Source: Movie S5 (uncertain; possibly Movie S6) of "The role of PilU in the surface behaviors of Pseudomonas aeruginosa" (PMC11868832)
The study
The authors label type IV pili and track single Pseudomonas aeruginosa PAO1 cells on surfaces, comparing wild type with mutants lacking the pilus motor proteins PilU or PilT, to learn what PilU does in surface behaviour.

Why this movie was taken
It is an example of an encounter between cells. The strain is wild type carrying the pilin-labelling plasmid (PilA-S99C) if this is S5, or the pilU deletion with the same plasmid if S6. Single panel, bright field merged with fluorescence. Green is Alexa Fluor 488 C5-maleimide, which labels the cysteine-substituted pilin; cell bodies can also appear green. Cells are on glass in a flow cell at 30°C. Frames are 2 min apart (53 frames, so about 104 min if none are missing); no clock is printed. Scale bar 5 µm.

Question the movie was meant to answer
What happens to a moving cell's position, orientation and posture when it, or its pili, contacts another cell?

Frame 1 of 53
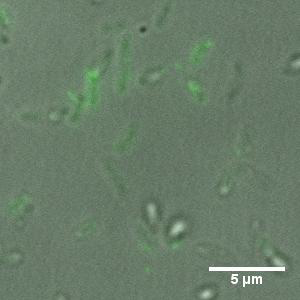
These Pseudomonas aeruginosa cells crawl on glass by twitching: a cell extends type IV pili, usually from a pole, the tips attach, and retraction pulls the body along. From other work, PilB drives assembly of pilin (PilA) from the inner membrane, PilT powers retraction, and PilU assists PilT, especially under load. Because pulling is mostly polar, it can drag a cell lying flat or tip it upright on one end. A neighbour adds an obstacle and another surface for pili to grip, so the movie asks whether contact shifts, turns or re-postures a moving cell.

At the start the population is sparse but already includes close neighbours. Many rods lie flat, including one about 4 µm long that may be near division, while compact cells with bright refractile centres are probably tilted or standing. Maleimide labelling differs greatly between cells. One strongly labelled rod is brightest at one end, beside an adjoining cell, which could be clustered pili or pilin in the envelope. Faint labelled spots lie between a tilted-looking cell and two labelled neighbours; they may be pilus material, but no continuous filament is resolved. A single frame cannot show which cells are moving or whether touching cells are daughters or chance encounters.

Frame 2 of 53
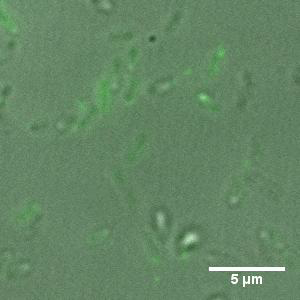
Over these two minutes most cells held their ground. Nearly everything, including an inert dark speck, moved by the same amount, so this is field drift rather than coordinated twitching. Once it is discounted, the two refractile, probably tilted cells in the lower centre remain anchored, and the labelled spot beside one keeps its place. Being close to a neighbour has not yet displaced them.

The clearest change is at the lower right, where a bright refractile cell is missing from its expected position while a faint neighbour remains. It may have twitched away, detached or lain down; two minutes is long enough to hide any of these. One labelled rod has swung slightly, which weak or unbalanced pilus pulling could cause.

The long rod now shows a pale gap near its middle, supporting approaching division, though focus could contribute. The bright polar label on the other rod has faded; pilus retraction or loss is possible, but bleaching or a focus change could explain it equally well.

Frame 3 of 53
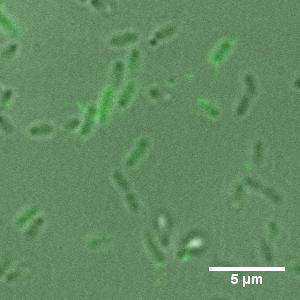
Most cells prove to be lying flat and staying put. The focal plane now sits on the glass, so their sudden sharpness is not a mass change of posture. Two neighbours in the lower centre differ: each keeps a refractile body but shows a dark pole to one side, as expected of a rod anchored at one end with the other raised. Labelled pilin remains at the anchored pole of the brighter one, which fits pili helping to hold it there, though the label could belong to the envelope.

After allowing for drift, the rod beside the dark speck appears to have swung and approached it by under 1 µm, probably by twitching, though its earlier outline was blurred. Several long rods have a mid-cell notch or bend, supporting division and making some touching pairs likely sisters.

Correction: the faded polar label noted earlier may reflect focus rather than pilus retraction. The missing refractile cell is still absent, and because the other raised cells stayed bright throughout, focus alone does not explain its loss; it probably left or lay down.

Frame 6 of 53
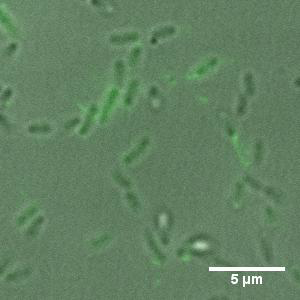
Two labelled cells are now clearly travelling while most of the population holds its place, as expected when pilus engagement differs between cells. The lower one barely moved at first, then advanced in a much larger final step, ending beside unlabelled neighbours. Slow-then-fast motion fits pilus tension building until an adhesion gives way. A labelled patch stayed where its rear pole had been, probably shed pili or pilin stuck to the glass, so the earlier isolated spots may be similar material. A second labelled patch lay beside the neighbours before this cell set off, and the narrow labelled streak ahead of the cell now runs to it. Pili gripping the patch could have drawn the cell there, but the streak may also be the moving, perhaps tilted body caught at different moments by the two channels; contact is not proven.

The upper traveller steepened, then swung flatter and shifted about 1.5 µm, bringing one pole to the site of a labelled spot. Pili gripping that spot could explain this, but no connecting filament is resolved. Nearby, a short cell's refractile end swung around its nearly fixed dark pole, consistent with a tilted cell pivoting on one anchored end. None of the neighbours has been visibly displaced.

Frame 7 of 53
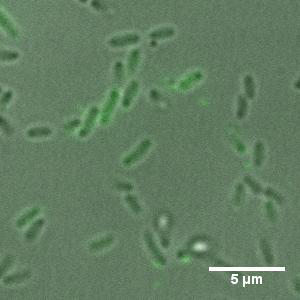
The upper labelled cell twitches along its long axis toward the labelled spot ahead of it. Net of drift it gains nearly 1 µm while the spot stays put, so their gap has roughly halved. That strengthens the idea of surface-attached pili at the spot hauling the leading pole in, although no filament is resolved and the spot could be stuck pilin.

The lower traveller's dark pole also advanced about 1 µm, into the site of the earlier labelled streak, so much of that streak may have been the moving body. The spot left near the neighbours is the patch that lay there before the cell came, not something its pili have just deposited. The neighbours stay still.

In the central pair, the upper cell's far pole swung by roughly 40° while its other pole stayed beside its partner, which barely moved. Unbalanced pilus pulling or a loosening sister-cell junction could explain this hinge-like turn. At the left edge, a short-looking cell now appears as a longer rod; it has lain down or slid further into view.

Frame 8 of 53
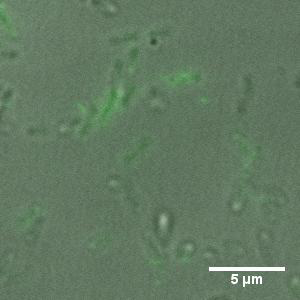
Most cells remain stuck flat: the focal plane has shifted and turned them into faint outlines, but these outlines hardly move, so the fading is not mass detachment. The shift helps reveal posture, because a few cells now show a refractile spot at one end, including the upper cell of the central hinge pair and a rod beside the lower traveller's neighbours. Those ends are probably lifted while the other end holds.

The brighter tilted cell has changed more than focus can explain. Its strongly refractile body is gone, although the other tilted cell beside it stays just as bright in the same plane, and only a weak round spot remains next to the labelled pole. The raised body has probably let go or lain down, and what stays behind may be a separate, shorter cell at its base, perhaps a sister.

The upper traveller's label lies flatter and merges with the spot ahead, fitting continued pulling and turning. The isolated spot behind stays fixed, supporting shed, glass-bound pilin. The lower traveller's label again stretches toward its neighbours and the patch beside them, but blur prevents telling pili from body, or showing contact.

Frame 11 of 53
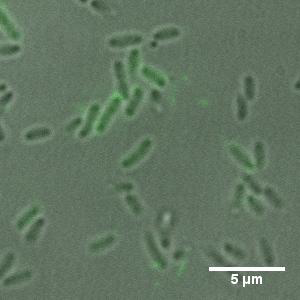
The upper labelled cell twitches onward and turns into a small group of neighbours. It shifts about 1.8 µm overall, with roughly half of that in the last two minutes, and rotates by about 40°. It now lies flat, its leading pole within about half a micron of a short labelled rod. Having travelled beyond the spot ahead, it can no longer be drawn forward by that anchor alone; new pilus attachments, to glass or perhaps a neighbour, are likely. Faint label stays behind, again fitting shed pilin. The turn begins before the close approach, so a collision need not have caused it, and the neighbours hardly move.

The lower traveller now resolves as a flat rod with one pole meeting an unlabelled neighbour. The labelled patch that lay there beforehand overlaps this pole, so the bright pole may be patch rather than the cell's own pilin, and pilus retraction cannot be read from it. The cell has stopped where neighbour and patch coincide; either could be what its pili grip.

Sharp outlines returning elsewhere confirm that the cells had stayed attached. Of the two tilted cells in the lower centre, the fainter one remains refractile and anchored. At the other's site only a short dark cell is left, with no raised body.

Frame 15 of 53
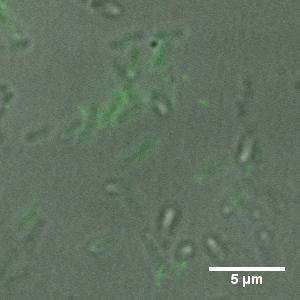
The lower traveller now reverses out of its encounter, pivoting and leaving the neighbours it had met. Another cell has appeared beside it and stays tilted, one dark pole held on the glass and its refractile end close to the contact site. The traveller keeps its roughly 2 µm length, so it probably did not divide into the pair; the newcomer more likely landed or twitched in between frames. The traveller then swings its free pole through about 70° and shifts its centre roughly 2 µm away, with label at the new outer pole. Pili pulling from that pole would explain the retreat, although a push from the arrival is possible. The unlabelled neighbours barely move. The labelled patch at the old contact site stays as well; it was there before the traveller arrived, so it is not material this cell left on leaving.

The upper labelled cell also turns steadily, by about 70°, and moves about 1 µm out of its group toward the dark speck, so its close approach did not trap it.

Most other outlines fade and return with focus, showing continued attachment. Near the lower right, one formerly flat-looking rod becomes strongly refractile, probably lifting one end.

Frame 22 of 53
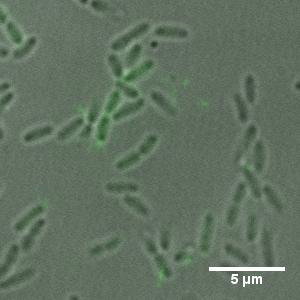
The upper labelled cell twitches back into the group it had left, so a departure is not final. It passes the dark speck, then reverses, travelling about 2 µm, and ends with one pole against two or three neighbours. It stays there several minutes, briefly showing concentrated label across the contact, then swings roughly 30° flatter in the last two minutes while that pole stays put. Pili gripping a neighbour or nearby glass could make this pivot, although the label could be pole or envelope pilin. The neighbours barely move.

The lower traveller, if tracked correctly, turns further and moves about 4 µm into open glass, then slows. The newcomer at the contact it left stays tilted throughout, its raised end beside the labelled patch and a neighbour, so this posture is held for at least 20 minutes.

Refocusing shows the central long rod as two angled cells, supporting division. The tilted refractile cell in the lower centre vanishes within two minutes, while the short dark cell at its base remains. That "anchored pole" may therefore have been a separate cell, perhaps a sister. The rod that lifted near the lower right is also gone two minutes later. Another rod appears beside the upper group and is gone two minutes later, without disturbing it.

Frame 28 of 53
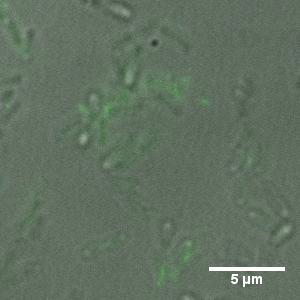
Contact does not pin these cells: several pivot or lift while one end stays near a neighbour. The upper labelled cell keeps its contact pole nearly in place at first while its free pole swings another roughly 40°, toward the labelled deposits. Within two minutes of the last pivot, the formerly flat, dark neighbour at that contact becomes short and refractile, and remains so even when others are sharp, so it has probably tilted up. Pili pulling on it could do this, but so could its own pili; this qualifies my earlier view that the neighbours barely respond. Just below, a labelled rod swings about 30° away from its end-to-end partner. At the group's outer edge another cell turns refractile beside its neighbours' dark poles and stays so.

In the right-hand group, the newcomer that had stood tilted beside the patch loses its bright end after about 44 min and is lying down. One half of a constricted long cell turns strongly refractile for at least two minutes, then vanishes while the other half stays; a daughter probably stood up and left after division. Elsewhere, a flat rod disappears from the chain's outer end and another flat rod joins below.

The lower traveller, if correctly tracked, swings toward the labelled patch beside it. The final blur is focus, not mass detachment.

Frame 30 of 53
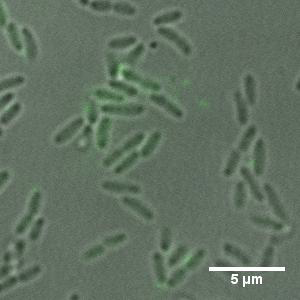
The upper labelled cell twitches headlong into its neighbours, and the encounter now changes posture on both sides. Having slipped back by almost 1 µm toward the labelled deposits, it advances about 1.1 µm along its axis in the last two minutes, turning only about 10°. It is deeply notched at mid-length, so it meets its neighbours while close to dividing. Bright label appears at its leading pole, where pili pulling on a neighbour or nearby glass would be expected, though pilin from a raised neighbour could contribute. The adjacent unlabelled rod had lowered to a blurred, nearly flat outline; now its near pole shifts about 0.5 µm the same way, while its far end blurs and has probably lifted. Pushing or its own pili could do this; the dark rod just below does not move.

Elsewhere several raised cells lie down while focus stays on the glass. A refractile cell in the lower labelled group becomes a flat rod, as do blurred ones in the right-hand group and top chain, and the long central rod's raised end settles. At the upper left, a rod beside a labelled neighbour swings roughly 35° about its middle.

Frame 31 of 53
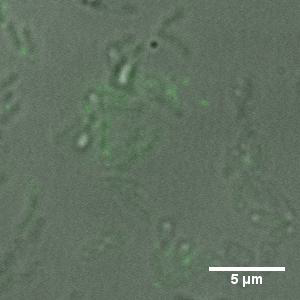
At the contact site, one cell now has its body raised clear of the glass while most of the population stays flat and attached. The focal plane has shifted above the flat cells, so their fading is not detachment: faint outlines persist, and the dark speck and labelled deposits have not moved. Against them, a steep, strongly refractile body just over 1 µm long lies where the upper labelled cell's leading pole met its raised neighbour. It is probably that neighbour, but the labelled cell's own outline is too faint to exclude its having swung and lifted. Pilus pulling between them could raise either cell, as could crowding.

The bright patch I assigned to leading-pole pilin was probably partly refraction from this raised body, since little label remains there. Label is now brighter beyond the labelled cell's former rear pole; pili, deposits or backward movement could explain it.

Below, the small refractile cell keeps its place and probably stays tilted. Weaker refractile spots in other groups suggest further lifted ends.

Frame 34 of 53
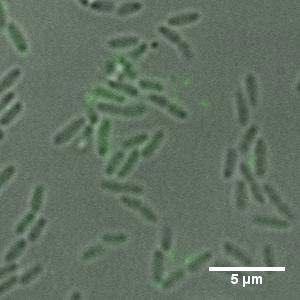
The upper labelled cell has divided at the contact site, where a cell stays raised for at least six minutes while its neighbours lie flat. Where one notched rod had pushed in, two short rods of about 1.4 µm now lie with a clear gap. The outer one keeps the old position, while the inner, strongly labelled one has turned roughly 40–50° steeper against the raised cell. Even with focus back on the glass, that raised cell keeps a bright refractile core between a short dark body and the labelled daughter. The dark body is probably its glass-bound base, so the raised one is most simply the old neighbour. Pili gripping neighbours or glass, or wedging by the dividing cell, could hold it up. The small refractile cell below also stays tilted.

The lower traveller, if correctly tracked, has likewise gone from one notched rod to two separated ones. A raised daughter end stays blurred while neighbours sharpen, then is flat two minutes later. The small cell that had lain down beside it is gone. Near the top, a rod swings roughly 10–15° flatter in the last two minutes, its inner end staying near the constricted long cell.

Correction: the label beyond the former rear pole faded rather than persisting, so it was probably not all fixed deposit, though refocusing contributes.

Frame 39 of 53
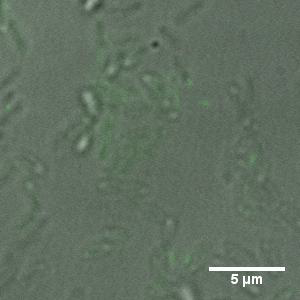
The raised arrangement at the contact site breaks up within two to four minutes, so it was less stable than I suggested. An elongated refractile body briefly spans the gap to the rods below, then mostly disappears, and a small raised end remains. Meanwhile the labelled inner daughter of the divided cell twitches about 3 µm outward over eight minutes, showing a bright flank as it starts and slowing as it passes the end of a flat neighbour. Its sister stays where it was. Two rods below turn about 20° steeper after the disturbance. Pushing, or pili released from or pulling on neighbours, could cause this, but no filament is resolved.

Division also rearranges the group. The long rod below resolves into two cells, and two other constricted cells open a gap and bend apart, including the one beside the dark speck. Daughter separation therefore turns neighbours without any chance encounter.

At the group's outer edge, a refractile body appears beside the labelled patch and stays refractile when others are sharp, so a resident has probably lifted or a newcomer attached. The final fading is focus; the dark speck remains in place.

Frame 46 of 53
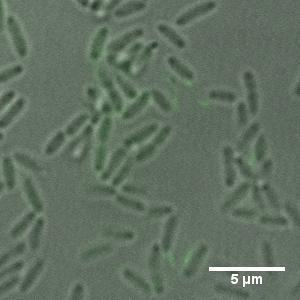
Crowded cells are lifting beside neighbours and lying down again, while most stay flat and attached. At the group's outer edge, the lower refractile cell stays raised throughout, with a dark pole next to its neighbours. The upper one shortens and shifts about 0.7 µm inward mid-interval, as expected of a body pivoting steeper over its base. Raised posture is therefore still present in this cluster despite the earlier break-up.

Beside the dark speck, two side-by-side rods now hold strongly refractile ends. One is the raised end left near the old contact site, which never fully lowered and now brightens. Its partner looks nearly flat at the glass, then lifts within two minutes. Both stay refractile when neighbours sharpen, so focus alone cannot explain them. Pili pulling at the opposite poles, or crowding, could lift both. At the group's lower edge another body is raised for two to four minutes, then a flat rod lies there.

In the right-hand group, half of a rod pair stays bright for about ten minutes, and a rod then lies nearly crosswise, its outer pole at the fixed labelled patch. A separated daughter probably lifted and resettled; pili gripping there could have guided it, but none is resolved.

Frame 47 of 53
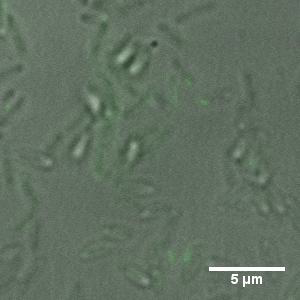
Tilted cells persist in the crowded cluster while most of the population stays flat on glass. The focal plane now sits above the glass, so the fading is not mass detachment: outlines, dark speck and labelled deposits keep their places. The pair beside the speck and both bodies at the group's outer edge stay refractile, so they hold raised postures across this interval, probably with one end anchored by pili or wedged between neighbours. The upper outer-edge body's bright part lies about 0.5 µm farther outward, which may simply be the higher part of a leaning cell.

Among the lower rods, a strongly refractile body stands where only a faint bright spot lay before. One rod's inner end has probably lifted further, although refocusing could have exposed an already tilted cell.

In the right-hand group and among several scattered rods, ends that were blurred at the glass plane are now refractile, supporting one-end lifting rather than wholesale standing. No pilus link is resolved.

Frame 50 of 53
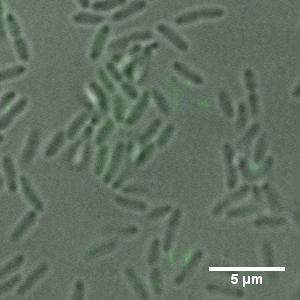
The crowded cluster keeps its tilted cells while a rod at its outer fringe swings free. Refocusing on the glass shows tightly packed flat rods, yet the pair beside the speck and both outer-edge bodies remain refractile for six minutes, so focus alone did not make them look raised. Short dark poles lie between the two outer-edge bodies, which lean apart, probably from neighbouring anchored ends. Pili or wedging could hold them; no filament is resolved. The third, lower body shows only a small refractile core, so it may be lowering.

The fringe rod, raised at its inner end, turns by about 60° and then another 30°, largely about its own middle, and finishes flatter with a wider gap to its neighbour. Unbalanced pilus pulling fits this better than a push, because the nearest neighbours hardly move. In the right-hand group, the rod that lay crosswise with its pole at the labelled patch has also swung by roughly 60° and left the patch, so that hold was brief.

Toward the lower left, an out-of-focus, probably lifted cell disappears in the last two minutes while the flat rod beside it stays. It probably detached or crawled away.

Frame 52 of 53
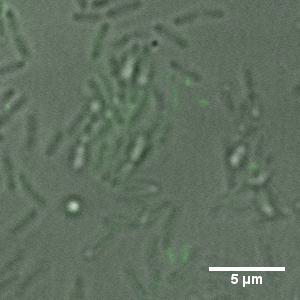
A raised cell at the cluster's outer edge pivots steeper instead of being dislodged. The upper of the two bodies shrinks within two minutes from an elongated refractile body to a compact spot about 0.8 µm inward, then stays there. The focal plane has risen, but a similar plane earlier showed this body leaning outward, so it has probably stood up over a base held by pili or neighbours. The pair beside the dark speck and the lower outer-edge body remain raised. The third body is strongly refractile again, so my suggestion that it was lowering was probably wrong.

Cells also move or arrive. A faint round body appears at one end of a solitary rod outside the cluster, then is gone as that rod ends about 1 µm farther along its length. It may be the rod's own end, lifted and set down ahead during twitching, or a passing cell. A brighter, ringed body then appears in open glass about 6 µm away. It is probably an end-on cell, newly landed or still above the glass; whether both are one cell is unknown.

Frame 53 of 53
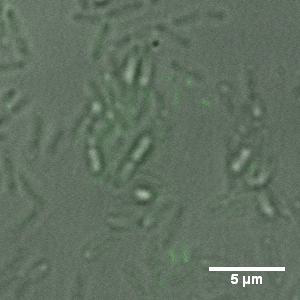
The cluster's raised cells stay anchored while one swings on its hold. The lower outer-edge body turns by roughly 25–30°, carrying its free end about 1 µm inward while the end nearest its neighbours moves about half as far. It stays refractile, so it has not lain down. Pili pulling on nearby cells or glass, or a passive swing about a loose attachment, could cause this. The upper body remains compact, and the pair beside the speck stays raised, although the higher focal plane contributes to their brightness.

The ringed cell in open glass has gone, so it was at most weakly attached. A similarly bright, slightly elongated body now lies below the cluster, about 4.5 µm away. It may be the same cell, drifting or swimming, or the rod there lifting steeply.

Overall, contact here does not impose one outcome: cells pivot, lift, stay or leave. No pilus bridge between cells was resolved, so pilus pulling remains an inference.

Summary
Twitching P. aeruginosa extend type IV pili and, from other work, retract them with PilT, aided by PilU under load (PMC12607626); polar pulling can drag, turn or tilt the body. Most cells here stayed attached, while a few were strongly motile. From about 4 to 20 min, two labelled cells advanced in uneven steps toward neighbours. The lower stopped where a neighbour and an older labelled patch coincided, then reversed away by 28 min, leaving a newly arrived cell that stayed tilted there until about 44 min. The upper left its group, returned and pivoted by 42 min; within two minutes a flat neighbour at the contact tilted up. After slipping back it advanced about 1.1 µm at 56–58 min and divided there by 64 min. The raised arrangement broke up by about 70 min as one labelled daughter twitched some 3 µm away. Division and probable arrivals turned the sparse field into crowded clusters, where several cells stayed tilted or pivoted to 104 min while flat neighbours held. Repeated focus shifts make some posture changes uncertain.

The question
The movie answers it partly. Contact had no single outcome. A moving cell stopped, reversed out (frames 11–15), left and returned (15–22), or held one pole while its free end swung roughly 40° (22–26). Posture changed near contacts: a newcomer stood tilted at one contact site (12–23), and at another a flat neighbour turned refractile (23), briefly lowered (29), then rose again as the dividing cell pushed in (30–35). Many other neighbours did not respond. Later tilting (46–53) occurred within crowds, where contact cannot be isolated as the cause. No pilus between cells was resolved, so the movie cannot separate pilus pulling from pushing, wedging or division. Without a comparison strain, it also cannot reveal PilU's role.

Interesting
1. Labelled deposits stay on the glass: one spot is left where the lower traveller's rear pole had been and persists from frame 6 to 53. Another lay beside the neighbours before that cell reached them, so the cell travelled toward it rather than leaving it. They could be shed pili or pilin-bearing envelope that cells grip. Persistence is clear; identity and effect are uncertain. TIRF with a membrane dye, controls lacking the cysteine or PilA, and tracking of approach angles would test this.

2. Cells in clusters hold tilted postures for long periods, one at the outer edge from frame 23 to the end and others side by side (46–53), and probable daughters lift after separating (24, 44). Crowding or division might promote vertical growth or departure. I am fairly sure some cells tilt, but not why. Z-stacks with lineage tracking, in wild type, pilA, pilT and pilU strains, would separate pilus forces from crowding.

3. Cell-body label falls to roughly 40% between in-focus frames 11 and 46, while the fixed deposit stays nearly constant. Cell-to-cell unevenness shrinks only in proportion. Simple bleaching or a display change should have dimmed the deposit too, so dilution of a prelabelled pilin pool by growth and division, or shedding, is more likely; unlabelled arrivals also lower the average. Confidence is moderate to low, because the label is faint. Single-cell quantification with bleaching controls, division-blocked cells and second-dye relabelling would test it.

